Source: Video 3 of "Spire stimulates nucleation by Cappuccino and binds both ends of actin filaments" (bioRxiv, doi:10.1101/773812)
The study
The authors combine fly genetics with purified proteins to ask how Spire (Spir) and the formin Cappuccino (Capu), both needed for the actin mesh of the Drosophila oocyte, work together. There are no cells in this movie. Biotinylated SpirNT (N-terminal half of Spir) is fixed to streptavidin beads and CapuCT (C-terminal half of Capu) is bound to it.

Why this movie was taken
To follow single filaments at a bead, using a low actin concentration. TIRF microscopy in a flow chamber, single panel. Beads are 100 nm in diameter, carrying SpirNT-biotin and GFP-CapuCT (green channel). Actin is 600 nM, 20% Oregon Green-labelled (magenta channel), with 600 nM S. pombe profilin. A title card opens the file. The legend says a white arrow marks the tracked filament. Scale bar 5 µm. A clock is printed, apparently min:s, reading 01:59 at the last usable frame; the frame interval is not stated.

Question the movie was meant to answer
How do actin filaments behave at and around the bead over time, and where along a filament is new actin added relative to the bead?

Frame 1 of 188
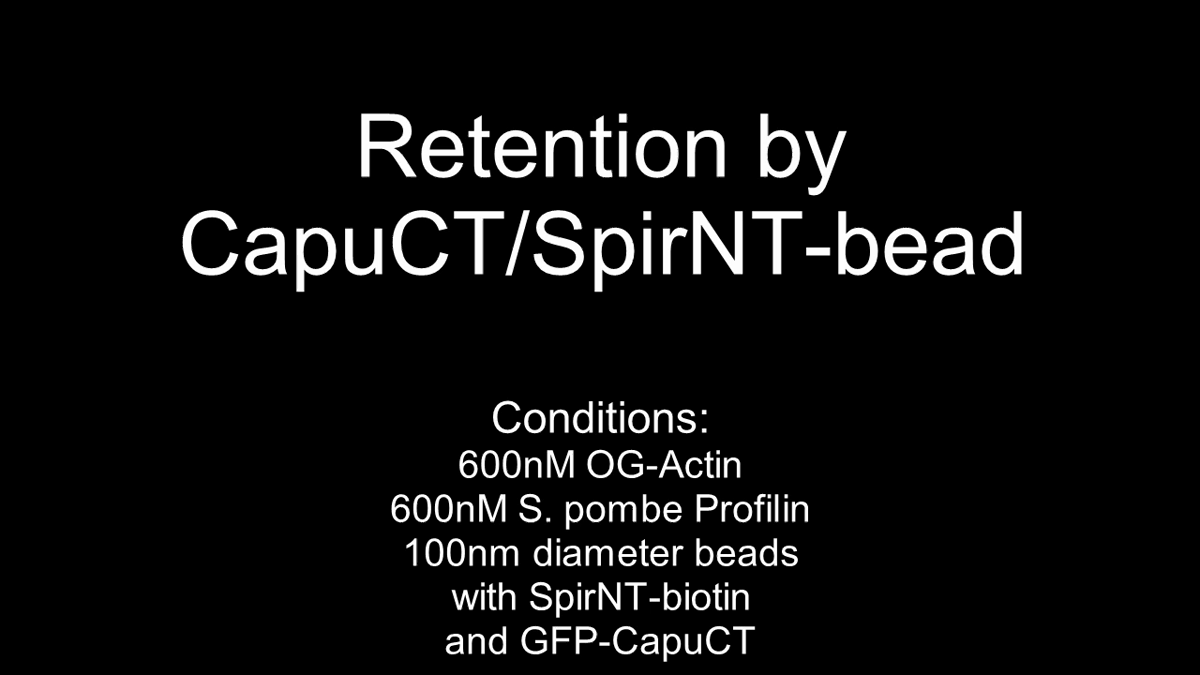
The system is a minimal actin-assembly site rebuilt from purified proteins. SpirNT, anchored to a 100 nm bead, carries a KIND domain that binds the Capu tail and four WH2 domains that bind actin monomers. CapuCT carries the formin machinery. In other work, its FH2 dimer nucleates filaments and stays on the fast-growing barbed end while subunits add, and FH1 feeds in profilin-actin. Profilin also suppresses spontaneous nucleation and pointed-end growth, so at 600 nM actin, growth should be almost entirely at barbed ends, probably around 1 µm per minute, with few enough filaments to follow singly.

The experiment asks which part of a filament the bead holds. If the bead holds a growing barbed end, new actin should enter at the bead and push older actin outward, perhaps buckling it. If it holds the pointed end or a side, the free barbed end should lengthen away from the bead. The test is not trivial, because KIND binding to the Capu tail has been reported to hinder Capu's hold on barbed ends.

No actin or bead is visible yet, since this frame is only a title card listing the reagents. Its word "retention" is the authors' conclusion, and it does not say which end is retained.

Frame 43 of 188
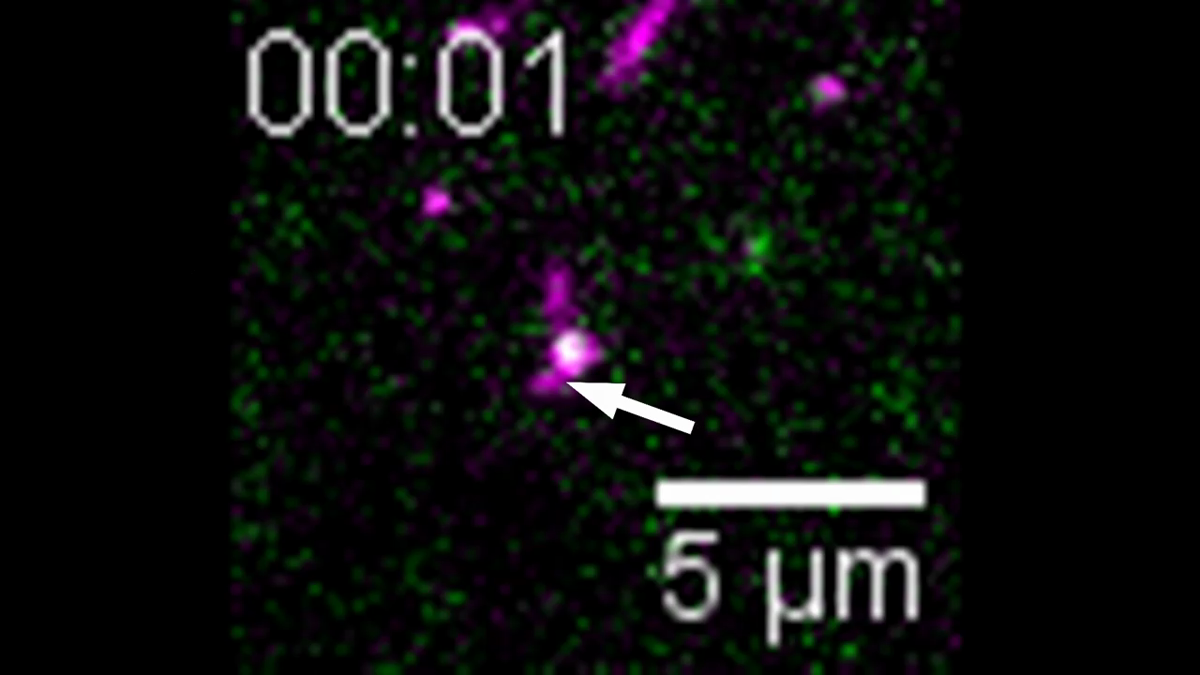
The bead is already working as an actin-assembly site when the clock starts. GFP-CapuCT and actin coincide in one bright spot, and two short actin extensions leave it, one about 1.5 µm long and the other, marked by the arrow, about 1 µm or less. At the roughly 1 µm per minute guessed earlier, these lengths would mean growth began a minute or two before 00:01, so nucleation itself was not captured.

The bead's strong actin signal probably combines several short filaments with monomers held on SpirNT's WH2 domains. Spillover from Oregon Green cannot explain the CapuCT signal here, because a bright actin filament or bundle elsewhere shows none.

A single time point cannot show polarity: the two extensions could be separate filaments nucleated at the bead, or one filament caught along its side. Two small actin spots nearby carry weaker CapuCT signal, so they may be minor bead-like sites, whereas the brighter filament or bundle is not visibly tied to CapuCT.

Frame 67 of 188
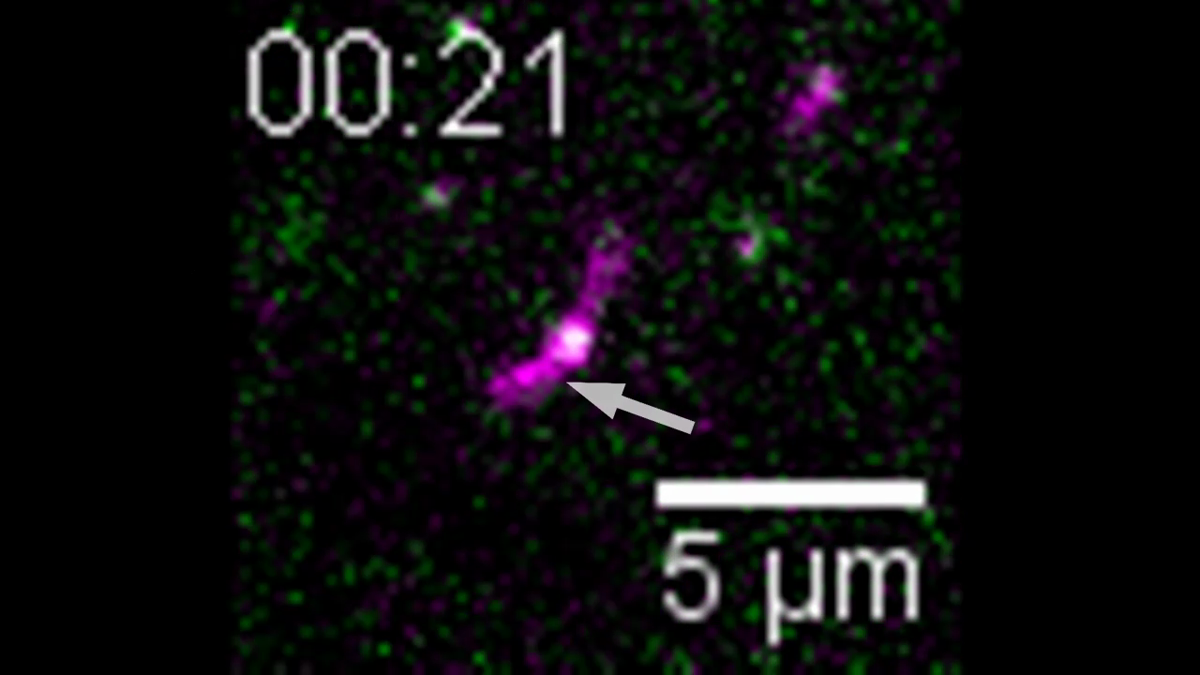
Both actin filaments on the bead are lengthening while staying attached to it. The arrowed one grows from about 1 to 1.8 µm in 20 s and the other from about 1.5 to 2.1 µm, each roughly 2 µm per minute. That is faster than my earlier guess, so nucleation may have come less than a minute before the clock started, though filaments tilting into the TIRF field could exaggerate the rate.

Gain on both sides argues against one filament merely sliding through a side attachment, which would shorten one arm. Two filaments, each growing at its barbed end, fit best. Both swing widely about the bead, most clearly at 00:17, so the tether is probably flexible while the bead itself barely moves.

Which end grows is still unresolved. CapuCT remains concentrated at the bead, without clear signal at the free tips, but a single dimer there could be too dim to see. No buckling appears, and free filaments need not buckle even when subunits enter at the bead.

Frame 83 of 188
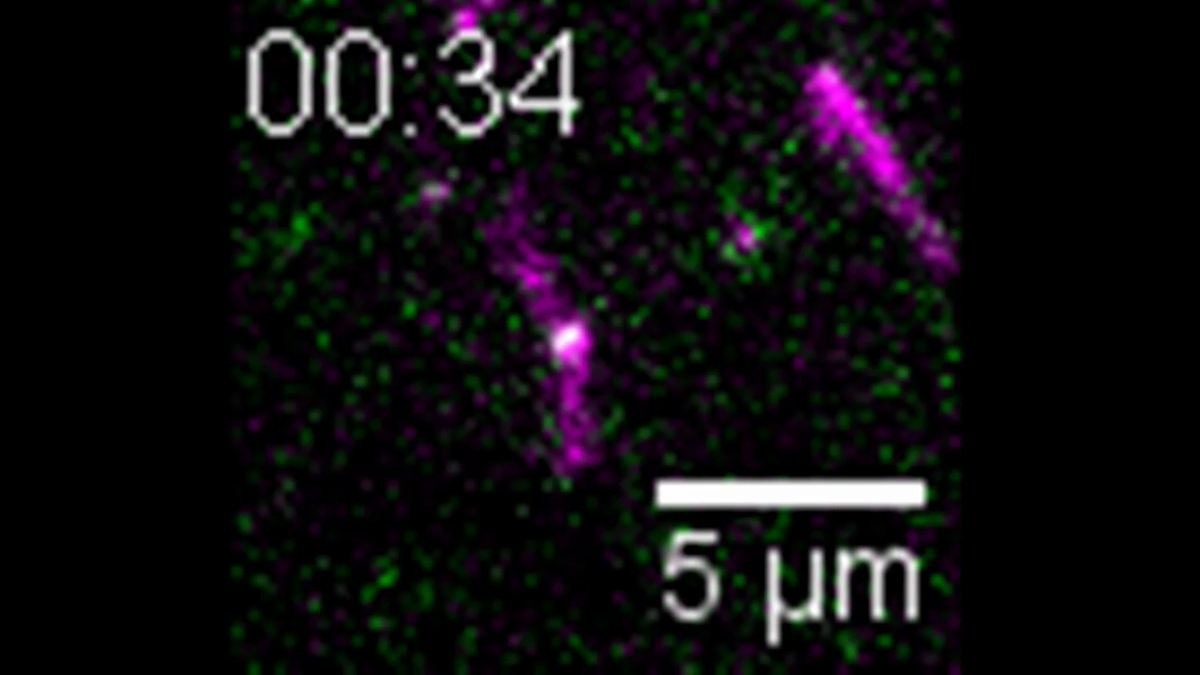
Both actin filaments keep lengthening while the bead holds one end of each. The arrowed one goes from about 1.7 to 2.4 µm and its partner from about 2.1 to 2.7 µm in 13 s, roughly 2-3 µm per minute given blurred, swinging tips.

The arms also pivot independently: they form a sharp corner at the bead at 00:27 and lie nearly in line at 00:31. Actin is too stiff to bend so sharply over a micron or two, so two separately tethered filaments now look much more likely than one side-bound filament.

The thicker actin structure nearby goes from a short spot to about 4 µm, too fast for growth here. It is probably an existing bundle, anchored at one end, swinging into the TIRF field. Its tip passes a CapuCT spot at 00:31 without being captured.

GFP-CapuCT stays on the bead, but without a mark along either filament, the growing end remains unidentified.

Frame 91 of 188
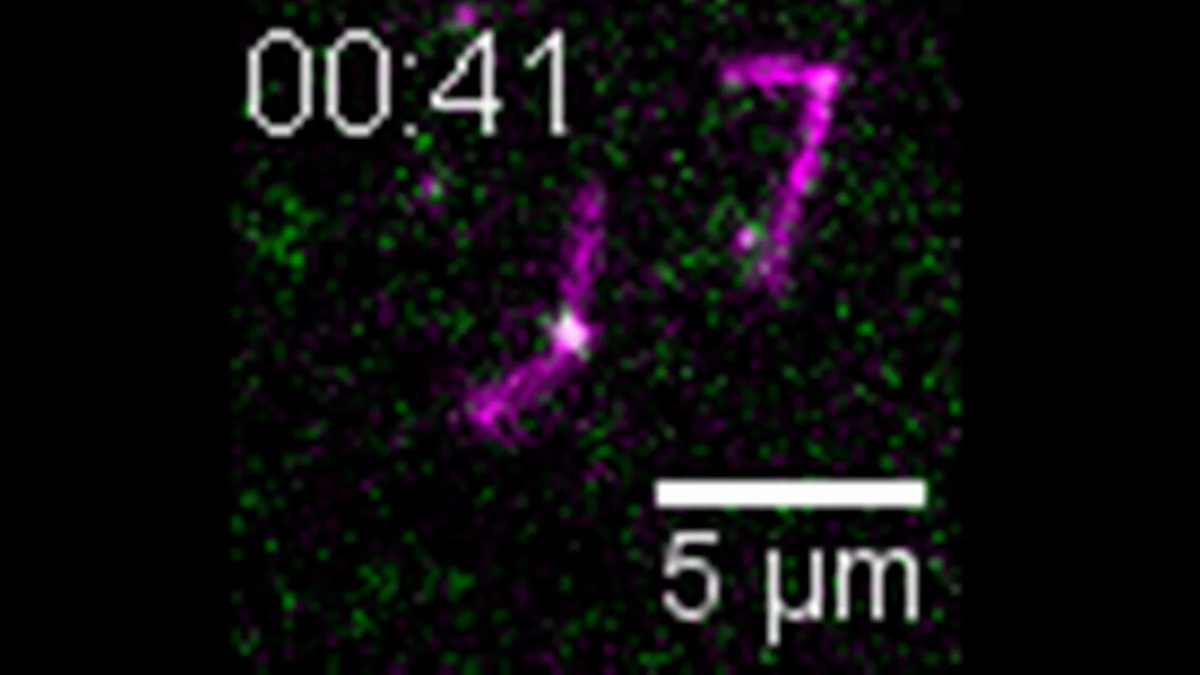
Both actin filaments stay tethered at the CapuCT-rich bead while their free parts swing about it, going from nearly in line to a sharp bend between 00:36 and 00:37. The arrowed filament is still the brighter one, so the two can be told apart through the swings. Their lengths are about 2.5-2.8 µm at 00:41, and the arrowed one has probably added about 0.3 µm in 7 s, as expected at its earlier 2-3 µm per minute. In that filament a step in actin brightness now sits about 2 µm from the bead, with the stretch beyond it brighter. If the step is part of the filament, it can serve as a mark: growth at the bead would push it outward, growth at the far tip would leave it in place.

The nearby actin now shows a second, shorter arm, about 1.5-2 µm, hinged to the 4 µm one at a fixed corner. This corrects my simple bundle anchored at one end: two filaments meeting at a surface-held site fit better, and the corner carries weak but repeated CapuCT signal, so it may be another bead-like tether. The long arm bends and its end overlies a CapuCT spot at 00:39, then lies beside it at 00:41, so no lasting capture is evident.

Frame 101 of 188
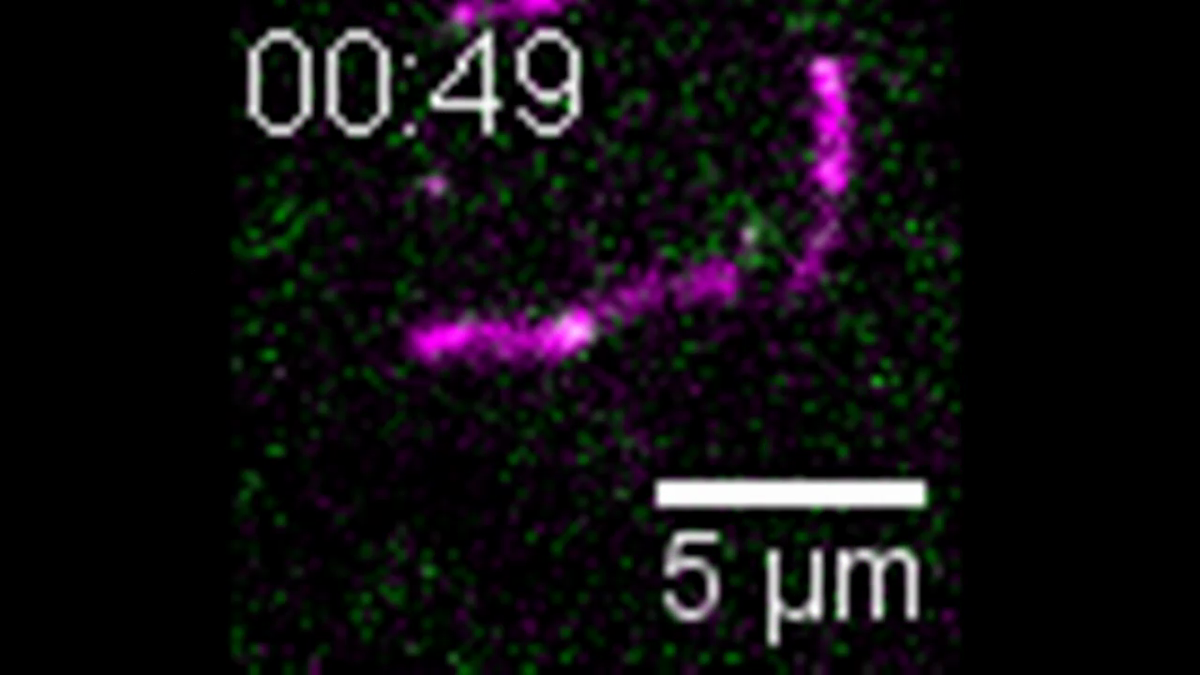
Both actin filaments keep elongating while the bead holds one end of each: the arms now reach about 3.0 and 3.2 µm, up from about 2.5-2.8 µm at 00:41. Since 00:01 they have gained 1.7-2 µm each, averaging roughly 2-2.5 µm per minute if the clock is min:s. In other work, a free barbed end at 600 nM actin adds about 1 µm per minute or less, so formin-accelerated growth is possible but not shown. Neither arm shortens as the other lengthens, and both still swing independently, most sharply between 00:44 and 00:46.

The arrowed filament's brightness step stays about 2 µm from the bead while its tip moves outward, and the partner has a similar step at 2.1-2.5 µm. This is the first direct hint that subunits join at the far tips, since growth at the bead would have carried each step out by about 0.3 µm in 8 s. The shift expected so far is still close to the reading error.

The neighbouring actin is probably two filaments hinged at one surface-held point, rather than a bundle. They fold together at 00:42, spread into a V, then overlap again at 00:49, when the signal is strong along the shared 2.2 µm and drops beyond it to about that of the bead-bound filaments. A bead filament's tip now lies near the separate CapuCT spot, without evident capture.

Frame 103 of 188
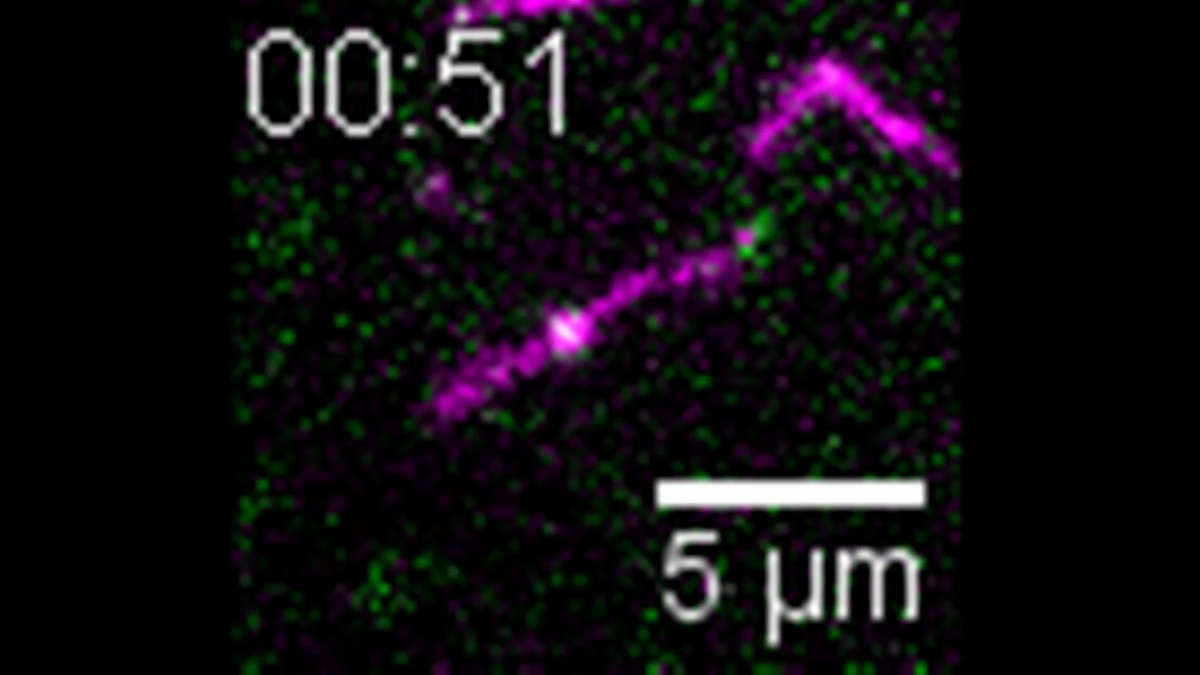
The tip of one bead-bound filament has now swung onto the separate CapuCT spot, so contact is possible for the first time, though one frame cannot tell capture from chance overlap. The filament appears to lengthen from about 3.2 to 3.7 µm in 2 s, far more than the 0.1 µm or less expected from the earlier rate. Most of that is probably the spot's own actin signal, already present at 00:49, joining the tip. If CapuCT there has bound the end, the tip should stop swinging. Any further subunit addition would then lengthen a filament held at both ends, and it should bow between them.

The opposite filament stays near 3 µm and has pivoted until the two lie almost in line through the bead, again without one gaining at the other's expense.

The neighbouring filaments have sprung apart from overlap into a V of about 2 and at least 3 µm, the longer reaching the field edge. Such quick separation supports two hinged filaments rather than a crosslinked bundle.

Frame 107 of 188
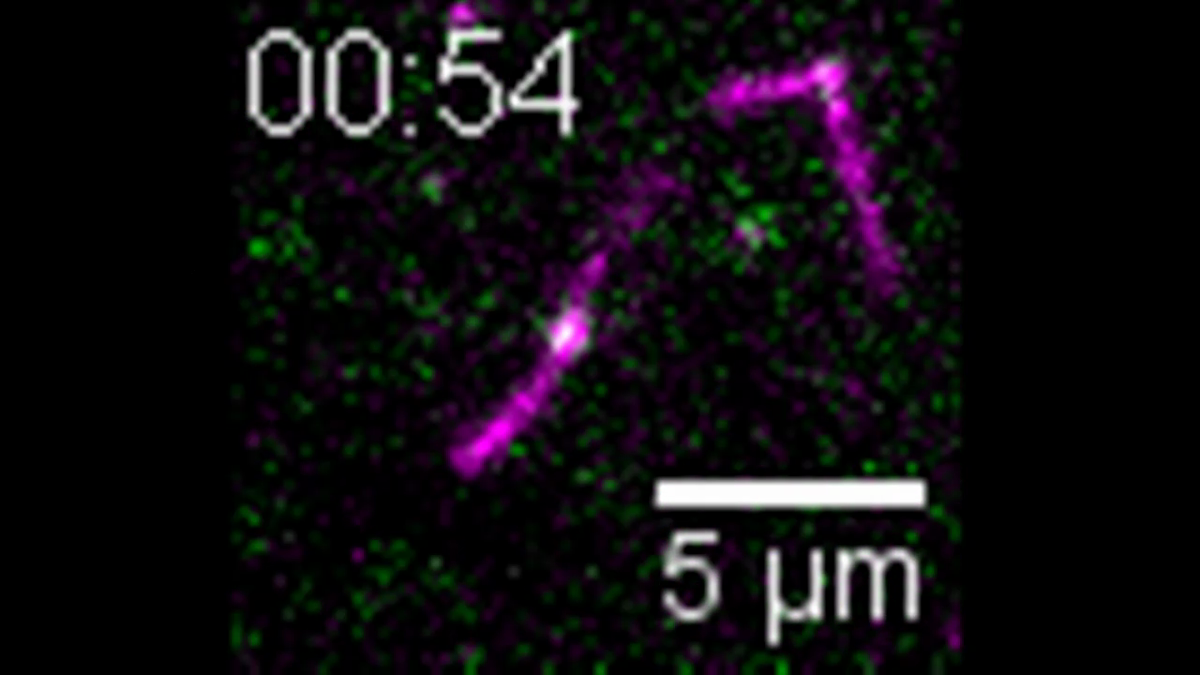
The bead-bound actin filament was not captured by the separate CapuCT spot. At 00:52 it still curves toward the spot, but by 00:54 its tip has swung about 1.7 µm away, leaving the spot and its faint actin behind. The brief bow therefore probably reflects thermal bending or a passing contact rather than growth between two holds. Without the spot's actin the filament measures about 3.5 µm, so the earlier 3.7 µm was inflated. Its outer part is now faint and blurred, as expected if it is moving quickly or tilting out of the TIRF field.

The opposite filament stays near 3.1-3.3 µm and pivots too, and both remain attached to the bead. Three seconds should add only about 0.1 µm, so growth is not measurable here. Its brightness step is still about 2 µm from the bead, as before.

The neighbouring V pivots about its fixed corner, with arms of about 2.2 and 4.2 µm. The corner again shows CapuCT signal. Bright actin filaments show none, so this is not bleed-through from overlapping actin, and a bead-like tether there is likely.

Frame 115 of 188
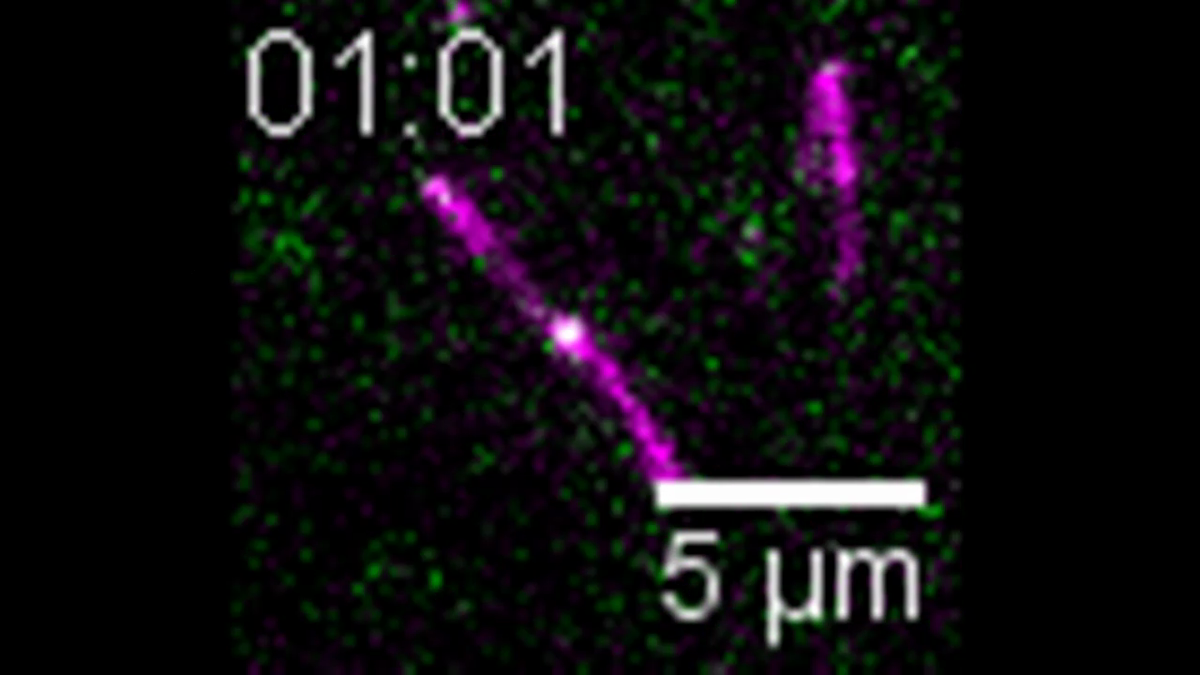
The bead keeps hold of both actin filaments as they pivot roughly 75° in the same direction over 7 s. A flow would sweep both toward one side, so rotation of the loosely held bead or chance Brownian swinging fits better. A single side-bound filament could also turn this way, but the sharp corners seen earlier still favour two.

The longer filament now reaches about 3.8 µm, but its tip lies over another small surface spot of mixed CapuCT and actin signal, present there at 00:54. The pale tip is therefore not evidence for CapuCT at the growing end, and the spot may exaggerate the length. Its partner is at least 3.2 µm, its tip possibly hidden under the scale bar. The expected gain of about 0.25 µm is plausible but not secure.

In the neighbouring pair, the long filament brushes the separate CapuCT spot at 00:59 and swings free by 01:01, again without capture. The shorter one has folded onto it, brightening their shared stretch.

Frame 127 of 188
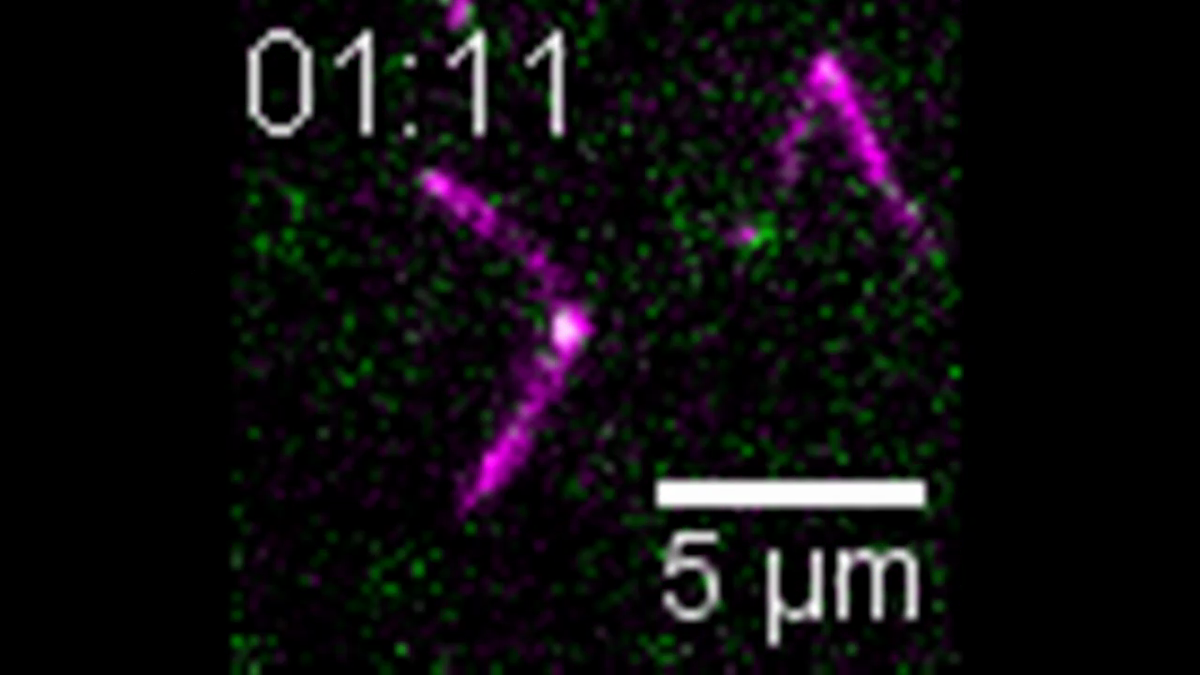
The longer bead-bound actin filament now seems held at both ends: its far tip stays within about 0.2 µm of the surface spot for 10 s, whereas chance overlap should have ended as its partner swung about 65°. The spot carried CapuCT and actin signal before the tip came, and its actin signal rose by about half when the filament docked. It could be a second SpirNT-CapuCT bead that has caught the tip; Spire's N-terminal half can cap barbed ends in other work (PMC3934834). Nonspecific sticking would look the same. With one filament pinned and the other turning, independent flexible tethers explain the motion better than the bead rotation I suggested earlier.

The held filament bows to one side at 01:06 and to the other by 01:11, with about 0.1 µm of slack. Thermal bending could explain this. Steadily increasing slack would mean subunits enter at a held end, though not which one.

The free partner reaches about 3.8-3.9 µm, from roughly 3.6 µm, consistent with continued growth. Its brightness step stays near 2.1 µm from the bead, so the added length lies beyond it.

The neighbouring pair, about 2.3 and 4.1 µm, has barely lengthened since 00:54. Its long arm comes close to the separate CapuCT spot at 01:09 but is clear of it by 01:11.

